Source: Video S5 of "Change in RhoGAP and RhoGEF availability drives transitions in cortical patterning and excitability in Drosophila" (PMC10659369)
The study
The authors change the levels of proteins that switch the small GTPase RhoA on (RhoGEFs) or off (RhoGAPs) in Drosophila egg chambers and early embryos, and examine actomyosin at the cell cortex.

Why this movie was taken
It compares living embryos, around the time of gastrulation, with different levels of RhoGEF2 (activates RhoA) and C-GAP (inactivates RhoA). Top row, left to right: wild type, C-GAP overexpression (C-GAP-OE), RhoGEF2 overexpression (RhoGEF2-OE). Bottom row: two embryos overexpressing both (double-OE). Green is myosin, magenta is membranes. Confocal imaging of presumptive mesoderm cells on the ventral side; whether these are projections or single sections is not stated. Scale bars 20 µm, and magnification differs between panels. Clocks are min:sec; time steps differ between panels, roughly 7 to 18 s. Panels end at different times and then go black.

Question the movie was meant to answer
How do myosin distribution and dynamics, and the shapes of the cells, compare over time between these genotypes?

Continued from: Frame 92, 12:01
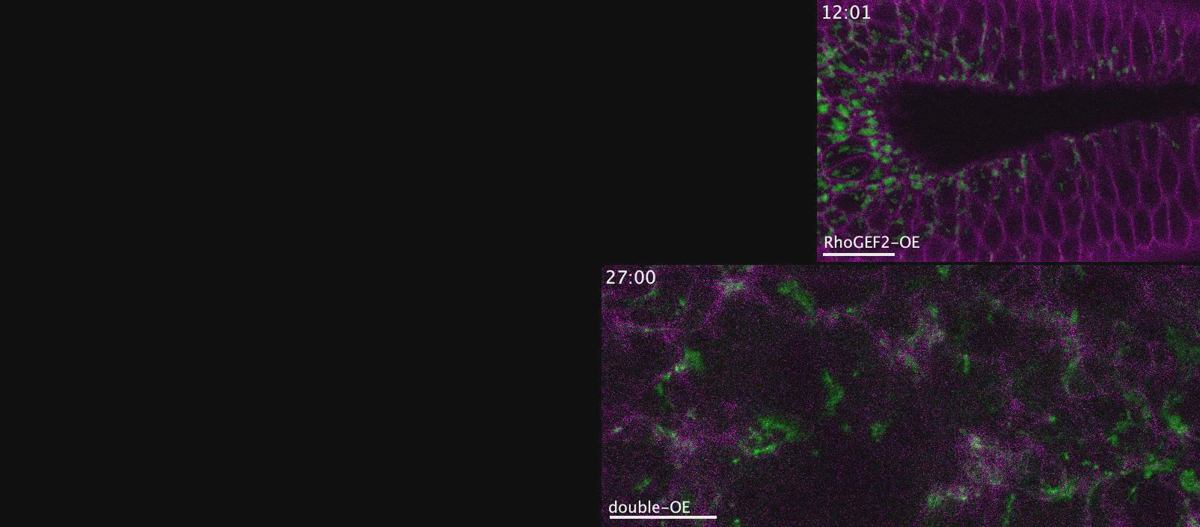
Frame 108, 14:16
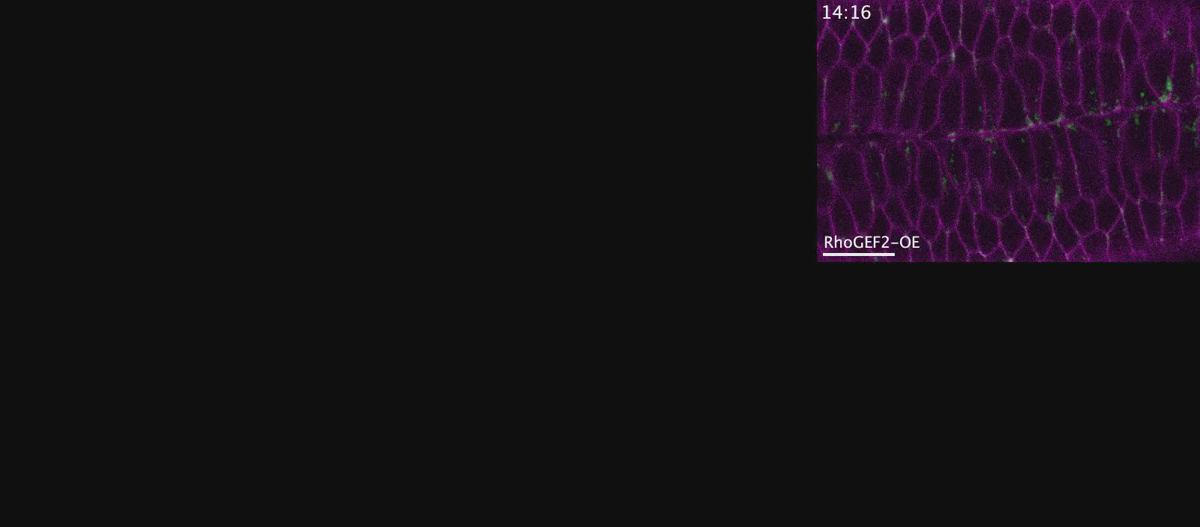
With extra RhoGEF2, the mesoderm finishes internalizing. The furrow tip leaves the field by 12:33, as the last densely myosin-filled apices drop from view, while the walls, already meeting at the older end, zip together behind it. The closure point travels about 30 µm in some 40 seconds (13:05 to 13:44), leaving a continuous midline seam by 14:16. Closure proceeds with only sparse myosin on the visible walls, so much of the force probably acts below the imaged plane or through the surrounding tissue; in wild type, folding can complete without apical contractility once past a transition (PMC8896829). Small myosin clusters persist or reassemble along the seam, mostly at its older end, and the cells beside it remain elongated. This embryo thus follows the wild-type sequence of constriction, furrowing and closure, tolerating the extra activator.

In the second double-OE embryo, the ragged myosin cluster gives way to broader patches and other networks rearrange before recording ends around 27:54, still without a furrow. Myosin was therefore never lacking. Raising both regulators probably makes the cortex wave-like, so that contraction passes over cells instead of holding them in the lasting, connected networks that folding needs, though torn cell boundaries and earlier defects may contribute.

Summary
RhoGEF2 activates RhoA and C-GAP inactivates it. Their cycle lets apical myosin assemble, turn over and link across cells into a contractile sheet. Times are each panel's own clock. Wild-type mesoderm gathered myosin into apical clusters by 02:38 and a shared meshwork by 07:54, furrowed abruptly by 11:18, and was closed along most of the view by 14:07 and fully by about 16:00. With extra RhoGEF2, dense myosin filled a broad band of constricting apices by 08:03. A furrow appeared around 08:30, advanced along the band and sealed by 14:16. With extra C-GAP, myosin stayed in small, separate foci (05:27 to 07:55), yet a shallow furrow formed late and was narrow but still open at 11:18. In double-OE embryos, myosin was abundant but travelled: as small patches and arcs in the first, and as bands recurring every two and a half to three and a half minutes in the second, where a boundary between two dark areas also broke down by 17:12, probably as cells tore. Neither folded before recording ended (09:09 and about 27:54). Probably, folding depends less on the amount of myosin than on lasting connections between networks, although these embryos were abnormal from the start.

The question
The movie answers much of it. Myosin distribution and cell shape differ clearly. Wild type at 07:54 and RhoGEF2-OE at 08:03 have a coordinated band of constricting apices. C-GAP-OE at 07:55 has sparse foci and mostly open apices. Double-OE at 06:24 and 26:07 has scattered patches, uneven cells and no shared furrow. Dynamics differ too: double-OE myosin shifts 2 to 3 µm in about half a minute in the first embryo, and moves in bands at roughly 0.2 µm per second in the second, whereas RhoGEF2-OE myosin mostly stays within its cells. Time steps of 7 to 18 s and drifting focus still prevent ranking of turnover rates. Single embryos, unequal starting stages and early double-OE defects also limit comparison. RhoA is not imaged, so faster cycling remains an inference.

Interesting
1. The C-GAP-OE mesoderm furrows although its myosin foci look unconnected. Weak pulls may add up, or forces at depth may suffice. The furrow is clear; the cause is uncertain. Laser cuts across the midline would measure tension, and deeper imaging would show cell shortening.

2. Furrows progress along the midline. With extra RhoGEF2 the fold enters at one end, and its walls later zip shut from that end; in wild type the cleft opens from both ends of this small view. In other work the ventral furrow propagates from mid-embryo toward the poles although myosin rises evenly, as expected of buckling (PMC9187723). A tilted embryo leaving focus progressively could look similar. I am moderately confident in the progression. Whole-embryo light-sheet imaging, then ablation ahead of the tip, would test this.

3. In the second double-OE embryo, myosin bands repeatedly set out from one lobed margin and cross the dark area, while one small clump persists there for nearly four minutes. I am confident that the myosin travels; that excitable RhoA drives it is likely but not shown here. In frog oocytes, adding one Rho activator and one inactivator together turns a quiet cortex into waves (PMC9206115), and a companion movie of other double-OE embryos shows large myosin fronts. Faster volumetric imaging of a RhoA sensor with myosin would show whether RhoA leads.

